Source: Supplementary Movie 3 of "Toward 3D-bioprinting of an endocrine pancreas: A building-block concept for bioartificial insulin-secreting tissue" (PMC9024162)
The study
The authors 3D-print parts for an insulin-secreting implant, an outer polycaprolactone (PCL) shell and an inner cell-laden hydrogel, and test them in culture and on the chorioallantoic membrane (CAM), a vascular membrane of the developing chick embryo.

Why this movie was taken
It belongs to the tests of PCL scaffolds, plain or with covalently bound heparin, on the CAM. Scaffolds were placed on day 9 of development and in ovo samples were explanted on day 18; ex ovo cultures allowed side-by-side comparison. This is colour imaging without fluorescent markers. The opening view shows a pale printed lattice, presumably the PCL scaffold, with a 5 mm scale bar and a clock at t = 0.00 min. The last view has no clock or scale bar, so the file may join several clips. Not stated: whether each scaffold is plain or heparinized, the developmental day, the frame interval, and whether each view is in ovo or ex ovo.

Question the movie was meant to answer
How do the blood vessels of the chick membrane relate to the printed PCL scaffold, and does heparin on its surface make a difference?

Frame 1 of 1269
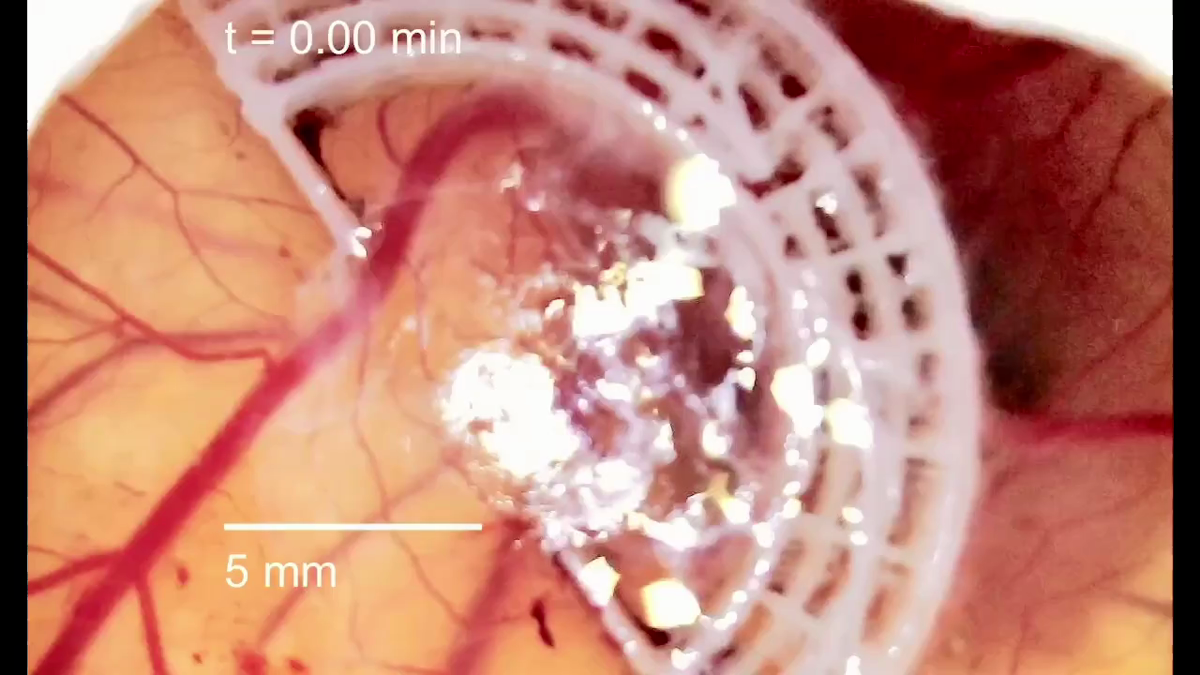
The chick's chorioallantoic membrane is the embryo's respiratory organ: allantoic arteries carry oxygen-poor blood out to a dense capillary bed under the shell, and veins return it oxygenated. The embryo's heart drives this circuit. Endothelial cells extend it under VEGF and other growth factors, while flow widens favoured channels into trunks. Here the membrane hosts a curved, open lattice, presumably PCL. Polymer alone offers no perfusion, so the test is whether host vessels approach, cover or enter its pores. Heparin could help by binding and presenting angiogenic growth factors, but this scaffold's coating is not stated.

The membrane already has a mature, hierarchical vasculature. A blood-filled trunk nearly 1 mm wide takes in or gives off side branches, then runs to the scaffold's open side and curves along its inner rim. Such a calibre implies sustained flow and remodelling, not a new sprout, though a still cannot show flow or whether this vessel is artery or vein. Pale, translucent tissue veils the trunk beside the strut tip, probably membrane thickening or growing over the implant. Fine branches reach the outer strut, but entry into the pores is unproven: dark red seen through them could be vessels beneath. Small dark red spots nearby may be minor bleeds.

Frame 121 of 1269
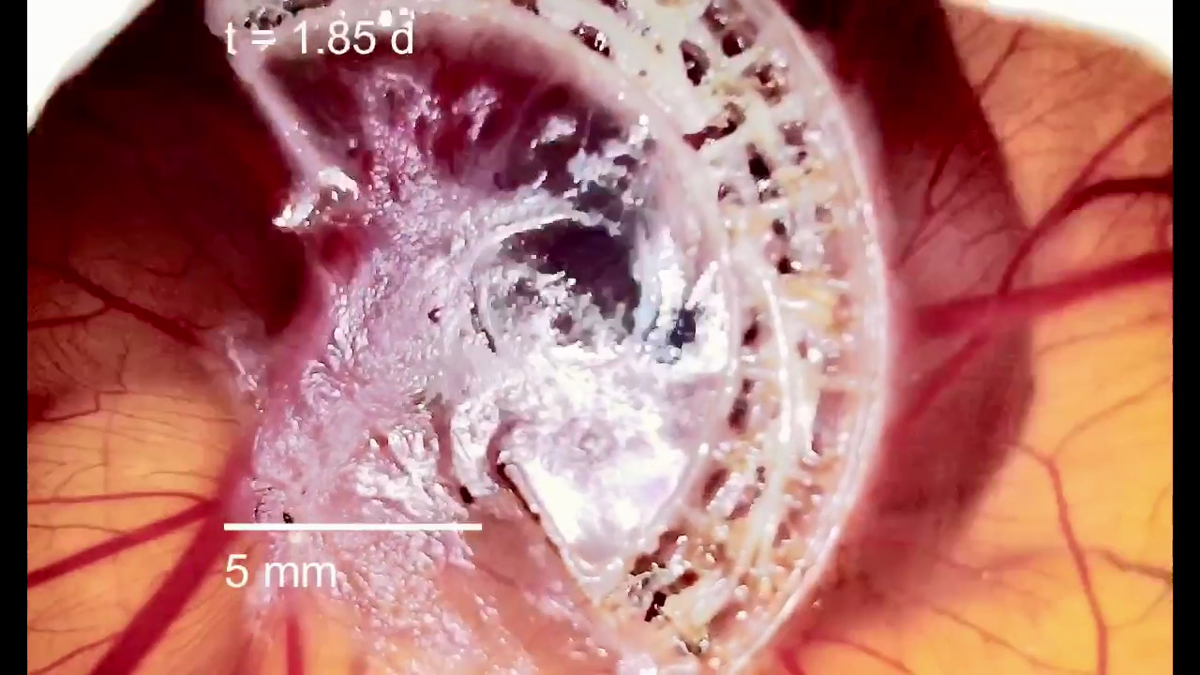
Over 1.85 days the membrane responds most strongly at the implant's open side. Pale, wrinkled tissue first appears as patches along the large trunk by about 0.3 days, forms a strip by 0.6, then spreads quickly after 0.9 until it bridges the opening and hides the trunk's course inside the rim. The chorionic epithelium is probably thickening and cornifying, as it does elsewhere beneath tumour implants, where altered gas exchange is suspected [PMC4619851]; drying or fibrin could contribute. The vessel is therefore hidden, not demonstrably lost.

Outside the rim, the vessels that now seem to converge on the implant are not new. The trunk and the looping vessel beside it are present within the first hours, and the trunk's fork is in view by about 0.8 days, as the implant slides nearly 2 mm toward its open side and carries this tissue with it. The shell edge moves far less, so the shift is real. Fine vessels beside the pale tissue look straightened, which also fits traction on existing branches. The shifting dark red mass beneath, probably the embryo with its membranes, changes which vessels stand out. The pores turn yellowish, perhaps with exudate, yet no vessel clearly enters them.

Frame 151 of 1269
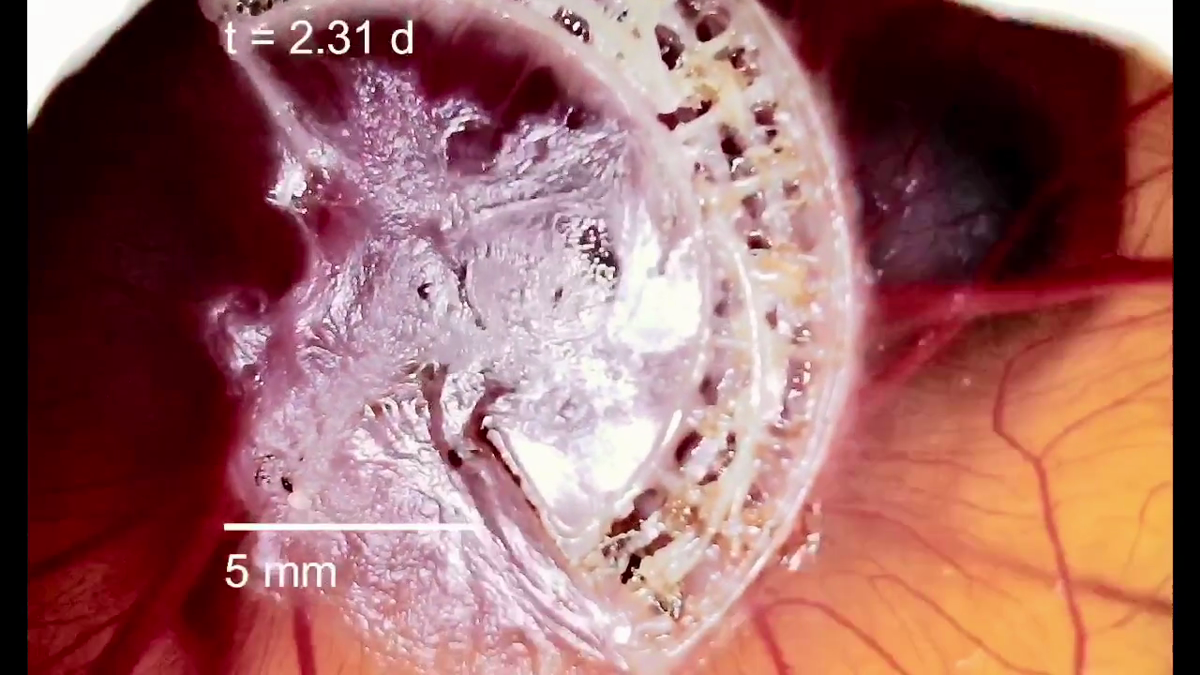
The membrane is closing the central gap inside the implant. The dark window there narrows to a small remnant as pale tissue extends across it; its alternation between light and dark along the way mostly reflects what lay beneath. A second dark window, under the upper arc, is still open. The sheet's lower edge gathers into parallel folds toward the scaffold tip, while the outer rim moves about 0.7 mm toward the sheet. The neighbouring vessel fork moves the same way, with no obvious new trunk. This strengthens the traction reading: stromal cells may be contracting the sheet, though shrinkage by drying or embryo movement could also pull.

Dark bodies come and go under the membrane within hours. The rounded, bluish-black one beside the rim at 2.31 days is probably the embryo's pigmented eye, implying that the embryo is moving and alive. Fine vessels are visible against it, a gain in visibility rather than proof of growth. Larger trunks still reach the rim, but none clearly enters the pores.

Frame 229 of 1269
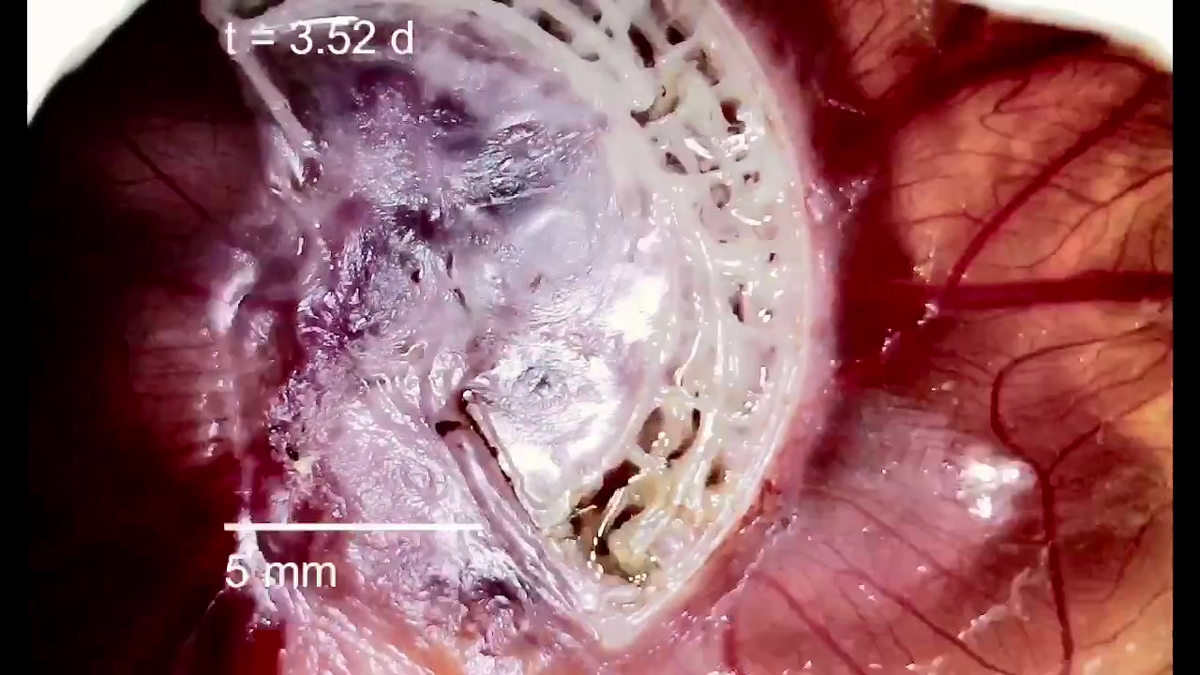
Vascularized host tissue is clinging to the outside of the scaffold. Along the lower outer rim a small strip of fine, branched red vessels, faint at the start of the interval, becomes distinct by about 3.2 days and travels with the strut. It lies on the wall rather than in a pore, and could be newly formed or existing tissue dragged up against the polymer.

The pores take up or expose pale, bloodless material. The yellowish contents give way to smooth white, first at the upper arc and most sharply after 3.3 days, while cavities near the lower tip enlarge and darken. Fibrin-rich exudate, stroma or rewetting could explain this; without blood-filled branches inside, it is not vascularization. A pale film veils the window under the upper arc, purple patches appear at the open side, and flecks build up along the vessel fork.

The rim retreats about 0.8 mm and the fork follows by about 0.5 mm, but the looping vessel farther out hardly moves. The fine parallel branches between loop and rim are therefore probably being stretched. Another large trunk near the shell edge brightens and fades as the background changes, so it is probably a deeper vessel shifting with the embryo, not new growth.

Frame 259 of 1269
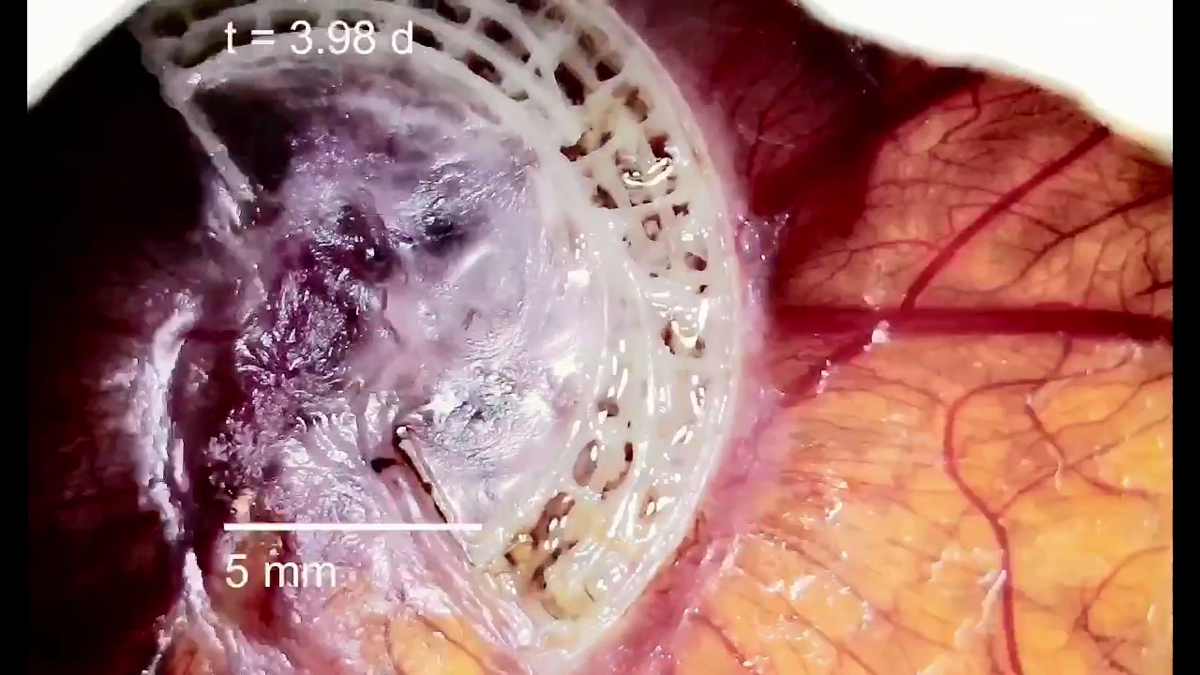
The embryo keeps moving beneath the membrane while the vessel network itself barely changes. A dark body swings under the fork several times within hours, then moves away, and fine branches between the rim and the looping vessel stand out against pale material, probably yolk. They were partly visible earlier, so this is contrast, not sprouting. The trunk and its fork persist, still blood-filled, and the trunk looks redder over the bright background, which weakens my low-oxygen suggestion.

Between 3.66 and 3.70 days the edge of the shell window steps inward by up to 1.7 mm while the tissue moves less than about 0.5 mm, so the egg or its opening was probably disturbed. After 3.75 days that edge stays put, yet the implant shifts about 1.1 mm farther toward its open side. The fork and looping vessel move the same way but slightly less, so over the interval their gap to the rim widens by roughly 0.4 mm. The nearly parallel fine branches crossing it are probably being pulled, not growing toward the polymer. The fine red vessels on the lower rim travel with the strut.

Upper-arc pores reopen, so their white contents were not stable ingrown tissue; draining fluid or a change in wetting fits better. No vessel visibly enters the pores.

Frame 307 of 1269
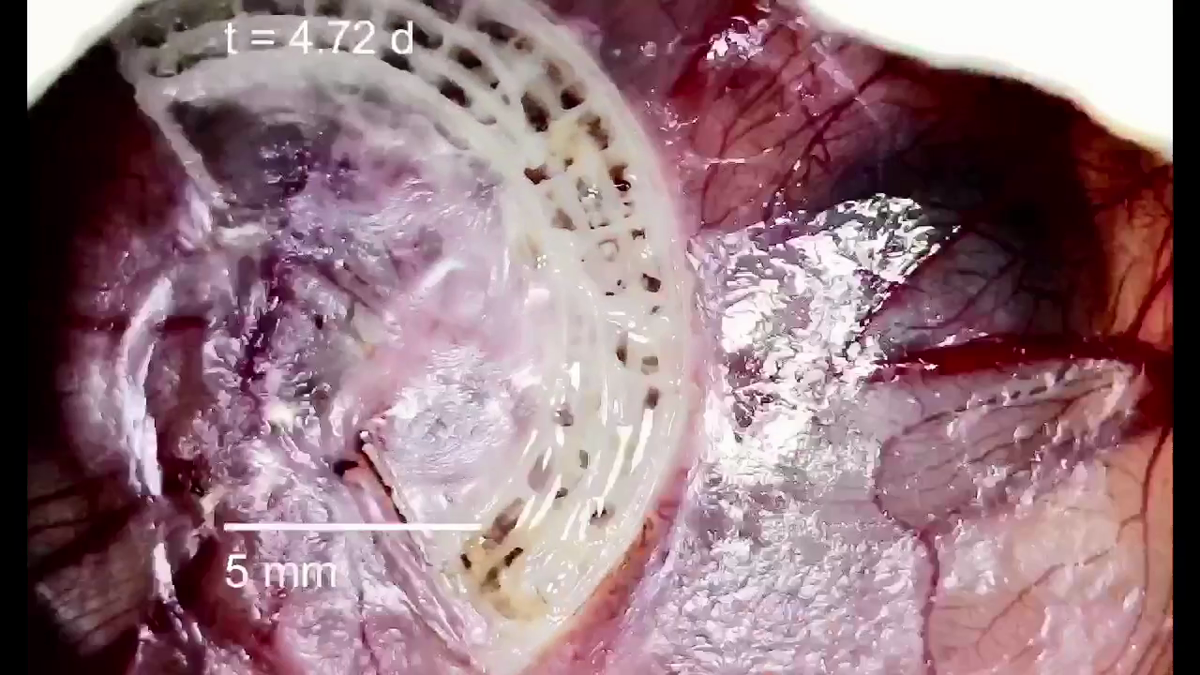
The membrane outside the rim is changing its surface while the embryo keeps pushing against it. Flecks already scattered between the lower rim and the looping vessel merge into a continuous, finely wrinkled, pale sheet by about 4.5 days, and this sheet stays. It fills in an area that was already speckled, so drying or cornification of existing chorionic epithelium, perhaps with a fibrin film, fits better than a front of growing tissue. Elsewhere keratinization has been found only directly beneath a tumour implant, not away from it [PMC4619851], which makes an effect of drying more likely here.

The dazzling patch over the fork is different. It comes and goes within hours, at 4.03, 4.16 and again from 4.40 days, often with a dark body, probably the embryo's head, pressing from below; the fork is clear between. It is a reflection from a wet, tilted surface, so at 4.72 days the fork is masked by glare, not overgrown.

The implant retreats about 1.1 mm, and the looping vessel follows by about 1.3 mm, so the two move almost as one sheet. On the lower rim a red hairpin vessel becomes visible beside the earlier branched strip after about 4.1 days. It may be growth, remodelling or an existing loop drawn onto the wall. The pores still contain no visible vessels.

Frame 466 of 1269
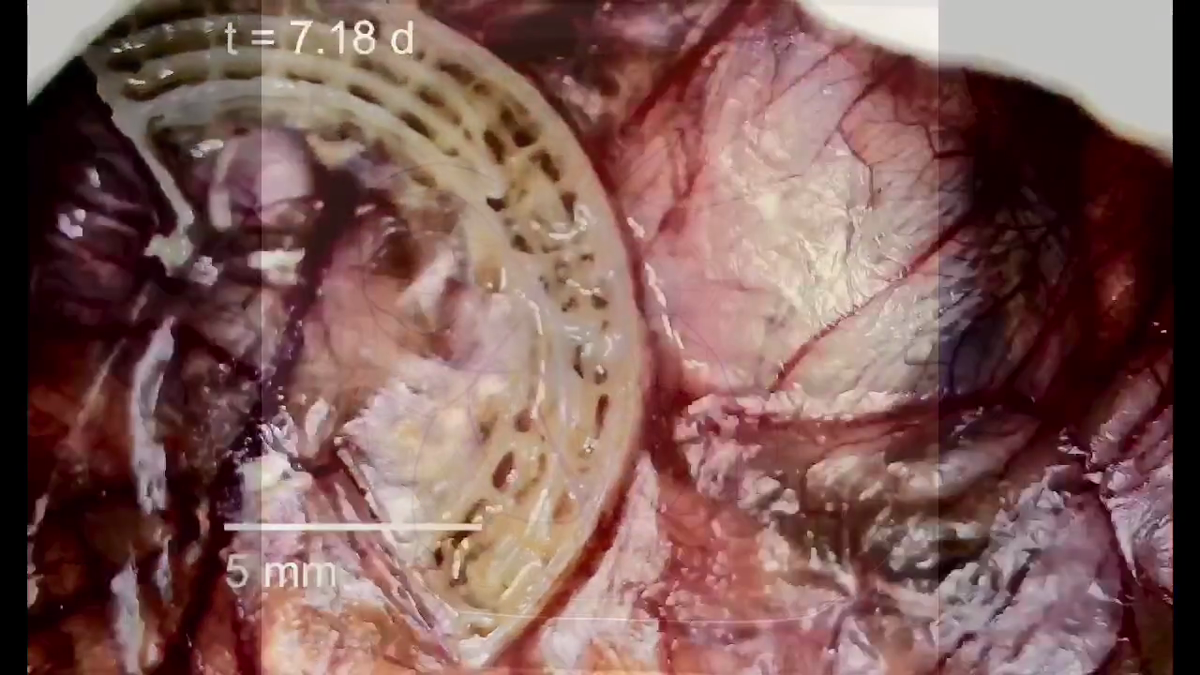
The membrane keeps its large vessels filled while its wrinkled surface buckles into coarse folds. The trunk and fork are plainly visible between reflections, as at 4.77 and 5.14 days. Ridges rise beyond the looping vessel around 5.1 days, and by about 5.4 to 5.5 days the sheet is coarsely folded and hides the loop. The folds are not fixed: they stretch smooth and pink, then crumple again, as pale and dark masses change places beneath. Slack created by the shifting implant and the moving embryo therefore probably adds to any drying, cornification or contraction. The trunk ends up duller and half-buried, so its flow cannot be judged.

The implant shifts about 1.3 mm toward its open side by 5.14 days, then only jitters by about half a millimetre. The fine red vessels on its lower outer rim merge into a continuous dark red band by about 5.5 days, well before the clip starts to dissolve, and late in the interval the band appears to reach the trunk. Its beginning as fine branches favours vascular tissue held against the polymer over simple pooled blood, but whether those vessels grew there or were dragged there is unresolved.

Within the rim, the veil becomes patchy and exposes deeper tissue. No branch clearly enters the pores.

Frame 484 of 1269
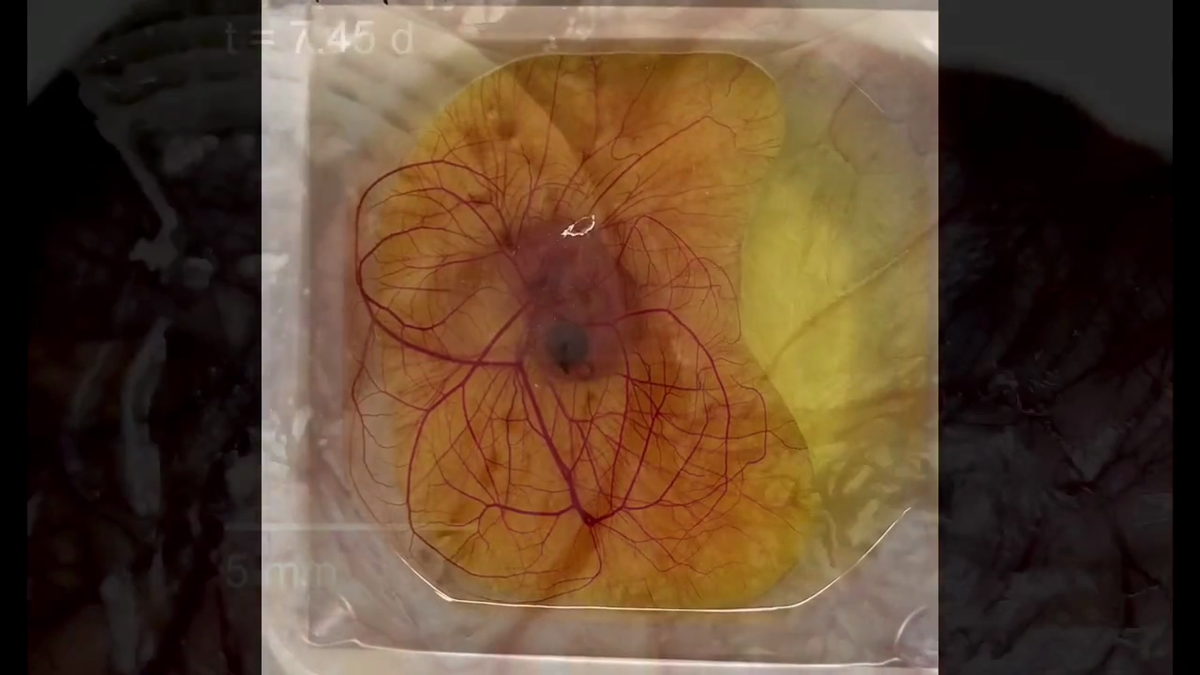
The first membrane is still being lifted and released by what lies beneath it, probably the moving embryo. Dark and pale masses keep trading places, and the coarse folds beyond the implant flatten near 7.27 days, exposing filled branches, then partly re-form, so at least some of the folding is slack in a pliable sheet. The red band still follows the rim and no vessel visibly enters the pores, so ingrowth remains unproven as this clip dissolves.

The incoming preparation is a different embryo, shown whole in a dish, probably ex ovo, so its vessels did not grow here and the fading clock and scale bar do not apply. Its large pigmented eye lies above the yolk, and filled trunks radiate from its body and divide into fine branches across the surrounding membranes. This orderly tree probably combines yolk-sac and allantoic vessels, which overlap here. No scaffold is evident on it yet, so it may serve as the starting bed.

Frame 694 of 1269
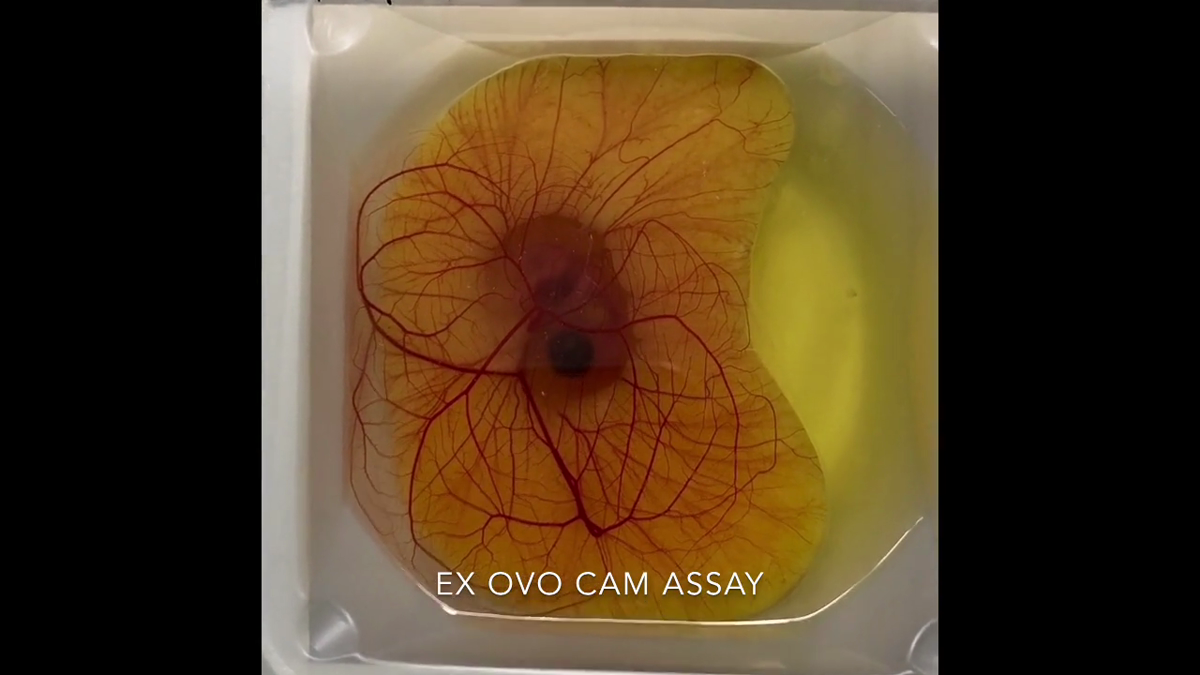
The cultured embryo rocks within its fluid-filled sac while its vascular tree stays essentially fixed. Its trunk alternates between a taller dome and a lower, broader outline, whereas the eye shifts only slightly relative to the large vessel fork. Chick embryos move by spontaneous neuromuscular activity and are also swayed by rhythmic contractions of amniotic smooth muscle; either could act here, though neither can be separated from the other or timed without a clock.

The caption confirms ex ovo culture. The same trunks and branches remain blood-filled, so clearer fine vessels reflect the end of the dissolve, not growth. Some branches extend past the yolk's edge, and sharp vessels cross fainter ones, supporting overlapping layers: probably allantoic circulation above yolk-sac circulation. Together, the movement and filled network suggest a living, perfused host, although flow itself is not resolved. With no scaffold visible, this view shows the host vasculature and cannot test polymer or heparin effects.

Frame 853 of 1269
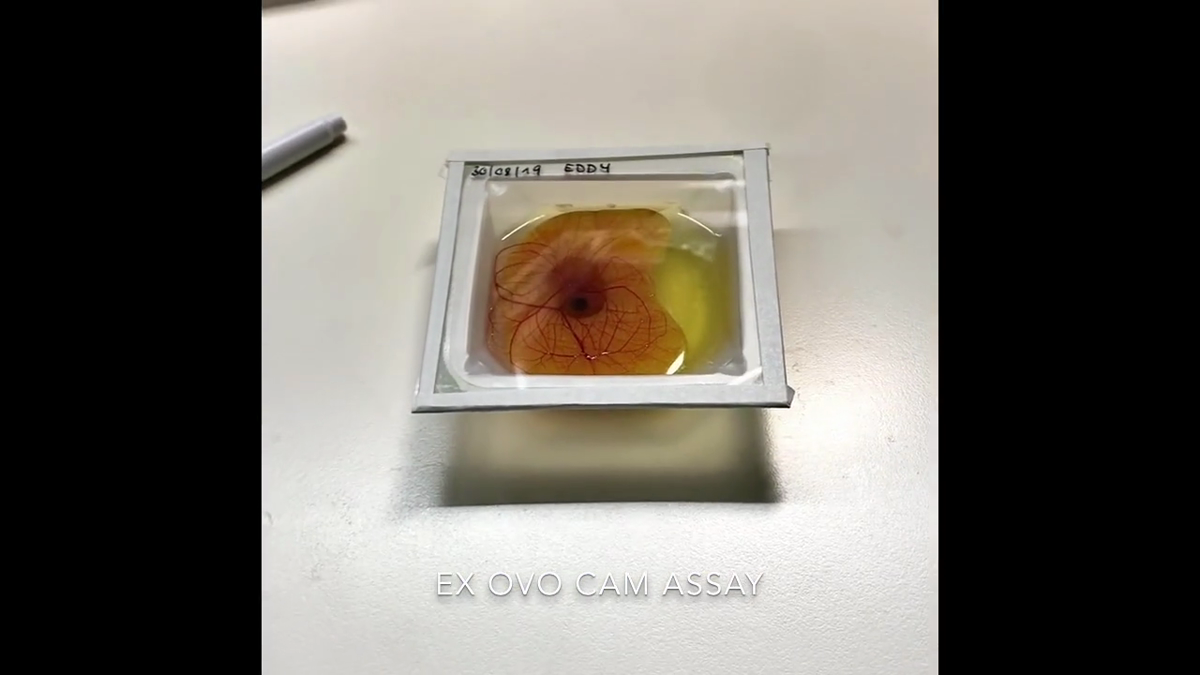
The cultured embryo and its vessels barely change. The head shifts slightly beneath the overlying trunks as the view closes in, which fits the rocking already seen. The same large fork and branches remain blood-filled, and the apparent changes in vessel size come from the camera approaching and then withdrawing, not from growth or dilation.

The wider view shows the culture's physiology: one embryo lies in a covered dish, apparently with air above its membranes. Without a shell, the allantoic part of the CAM must exchange oxygen and carbon dioxide with that headspace, and the cover probably limits drying. Elsewhere, shell-less embryos also lose their main calcium source unless it is supplemented. The translucent fluid beside the yolk is probably albumen. It contains no visible vessels, and most branches stop at the yolk's margin there.

The handwritten date does not establish developmental age. No scaffold is visible, so this remains an illustration of the host system, not a test of heparin.

